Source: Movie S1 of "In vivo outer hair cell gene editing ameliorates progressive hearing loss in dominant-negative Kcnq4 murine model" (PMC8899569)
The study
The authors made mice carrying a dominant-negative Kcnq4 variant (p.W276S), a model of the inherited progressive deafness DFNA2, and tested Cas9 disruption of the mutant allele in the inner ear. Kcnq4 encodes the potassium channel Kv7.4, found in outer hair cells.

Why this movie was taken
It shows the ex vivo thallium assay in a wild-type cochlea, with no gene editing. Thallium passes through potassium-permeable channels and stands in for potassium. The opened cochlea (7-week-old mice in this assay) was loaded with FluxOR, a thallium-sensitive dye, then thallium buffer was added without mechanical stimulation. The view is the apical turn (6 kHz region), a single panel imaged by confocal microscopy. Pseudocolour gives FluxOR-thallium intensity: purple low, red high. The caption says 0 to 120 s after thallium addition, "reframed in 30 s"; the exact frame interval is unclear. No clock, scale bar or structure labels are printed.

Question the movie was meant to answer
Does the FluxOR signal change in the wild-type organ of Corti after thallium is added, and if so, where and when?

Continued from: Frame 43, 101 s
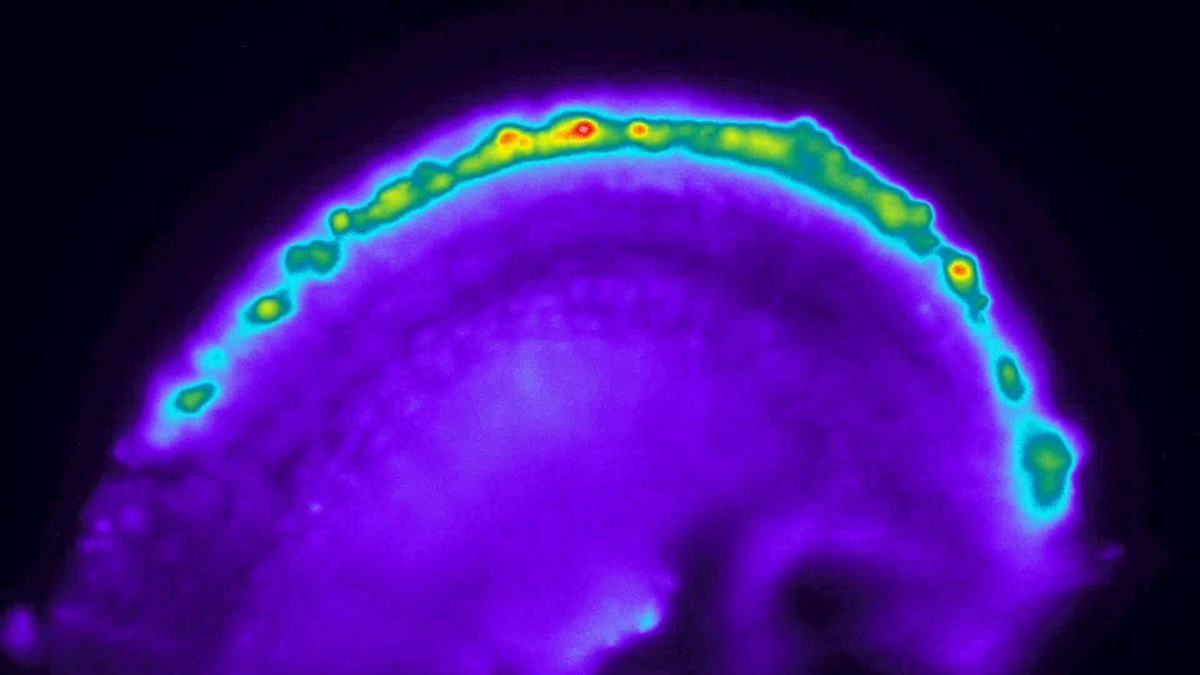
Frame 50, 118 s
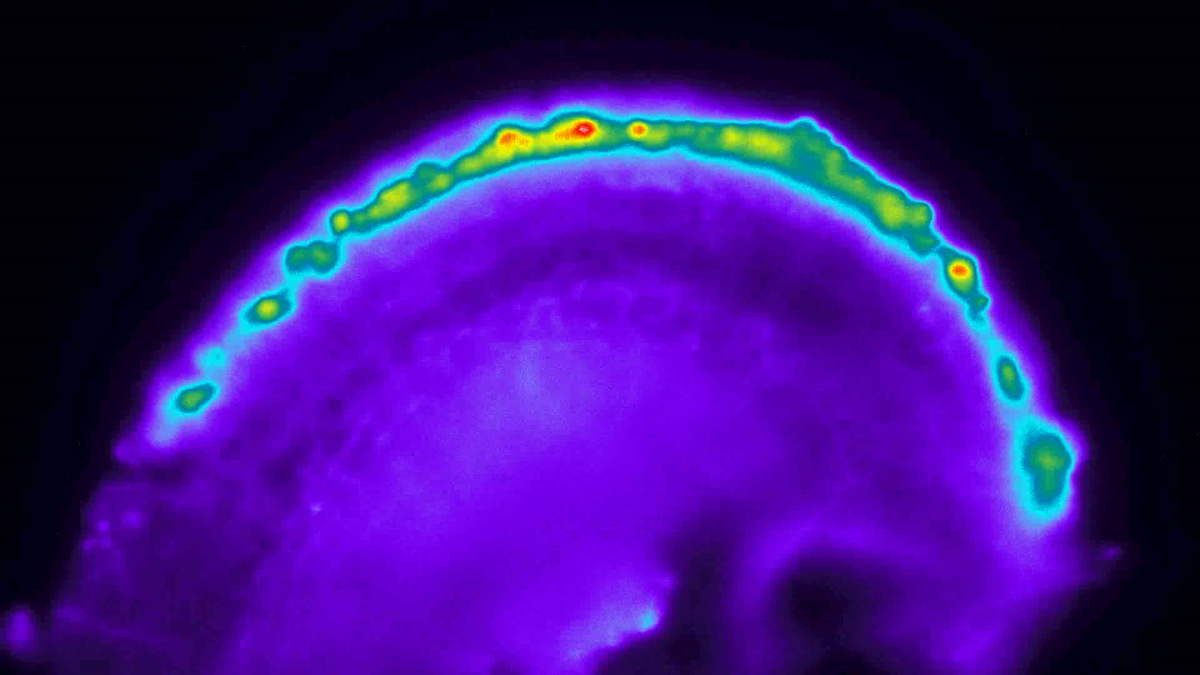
The organ of Corti shows no resolvable further net thallium uptake. FluxOR stays level within flicker in the hottest patch of the outer band, its neighbour and the bright bead farther along. Near-balanced entry and exit, exhausted dye response or very slow influx would all look like this.

Over the whole movie, the wild-type response is a modest, patchy gain at peaks of the outer band, emerging mainly between about 24 and 55 s, together with a modiolar edge rise that has largely faded. The band as a whole has become narrower and its flanks and the inner tissue dimmer. Resting thallium entry, including through Kv7.4, is compatible with the gains, but a focus change probably accounts for part of them. Only comparison with mutant tissue or a Kv7 blocker, with focus controlled, could show Kv7.4's share.

The inner rows lie well away from the band, across a darker strip that may be the inner sulcus. They are therefore more likely to be interdental cells of the spiral limbus than hair cells, and their dimness probably says little about outer hair cells.

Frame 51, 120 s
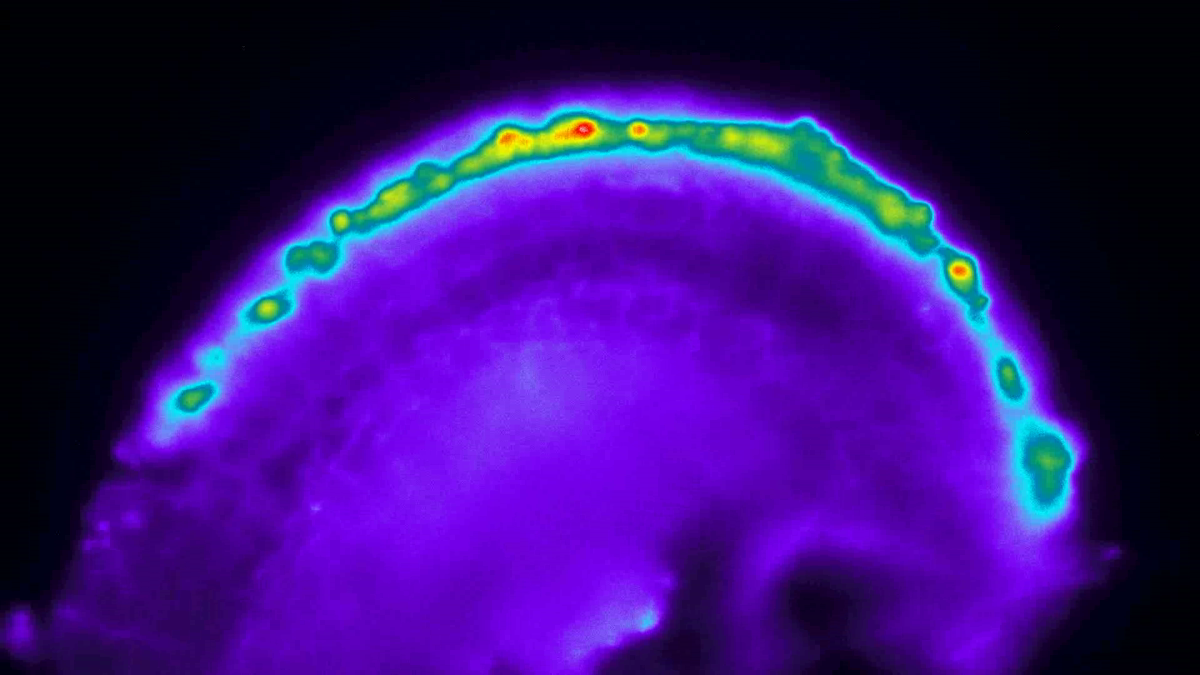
The organ of Corti shows no resolvable change in thallium content over these last two seconds. FluxOR holds its level in the hottest patch of the outer band, in its neighbour and in the beads toward both ends of the turn. The faint glow beyond the outer margin breaks up slightly while the adjacent beads stay constant, so it reflects video encoding rather than thallium or dye leaving cells.

The separate beads are informative because they all began with clear FluxOR signal yet ended differently. The bright bead keeps its gain, two beads near the opposite end keep only about half of theirs, and the smallest bead and one member of the paired bead finish dimmer than they began. Dye presence alone therefore did not produce a rise. Cells may differ in open routes, access to the buffer or health, but beads lying at different depths would also diverge if the focus moved.

A steady signal shows a steady net level; ions may still be exchanging through Kv7.4 or other routes.

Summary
In the living cochlea, outer hair cells take up potassium through transduction channels and release it basolaterally, largely through Kv7.4. In this assay, thallium should enter through open potassium-permeable routes and brighten FluxOR. With no mechanical stimulus, resting channels, the Na/K pump and resting transduction current are all candidates.

At 0 s the organ of Corti already has a strong, beaded FluxOR band along its outer margin. Little changes by 17 s. From about 24 to 34 s the hottest patch, the small spot beside it, several separate beads and the modiolar edge patch gain signal almost together. Meanwhile the band's flanks, one member of a paired bead, the smallest bead and the inner tissue begin to dim, with a marked step at about 36 s. By 55 to 70 s a neighbouring patch has also strengthened. The modiolar edge patch then fades back most of the way by 91 s. To 120 s the brightest sites change only marginally, and the inner cell rows never gain. By the end the band is about a quarter narrower. Slow, local thallium accumulation combined with a small focus change is the likeliest reading, but the cells and channels responsible are unresolved.

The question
FluxOR does change in this wild-type cochlea, but as a redistribution as much as a rise. Peaks in the outer band gain, mainly between about 24 and 55 s, while their flanks and the inner tissue lose signal. Comparing 17 with 34 s shows the first rise, 38 s shows the losses, 55 to 70 s show the neighbouring patch added, and 91 and 120 s show little more in the band. The movie therefore answers only partly. Gains in widely separated places within a few seconds, paired with losses between them, suggest that focus contributes; sideways drift is too small to explain it, and uniform bleaching would not brighten the peaks. The nominal times are uncertain, there is no pre-thallium baseline, and outer hair cells are not resolved. Nothing here isolates Kv7.4; a Kv7 blocker or mutant tissue would be needed, with focus controlled.

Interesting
Neighbouring parts of the band behave differently: the hot patches and the bright bead keep their gains, two beads near the opposite end keep only about half, and the smallest bead and one member of the paired bead end dimmer than they began. I am confident of the differences, but not of their cause. Cells may differ in thallium entry or health, or lie at different depths; z-stacks with a viability dye and a thallium-insensitive reference dye would test it.

The modiolar edge patch brightens by 34 s, away from the presumed outer hair cell region, then fades. Thallium entering and leaving damaged cells, or other channels and the Na/K pump, could produce this, as could focus. I am fairly confident of the rise and fall, but not of their cause; viability staining, ouabain and potassium-channel blockers would help separate these.

Beaded peaks stay sharp rather than spreading, although supporting cells are known to be coupled by connexins 26 and 30 (PMC9104564). The sources could be cells with concentrated dye or weak coupling. Confidence is low, since uneven dye can hide ion spread. Post-imaging staining for myosin VIIa and supporting-cell markers, plus gap-junction block, would test both ideas.

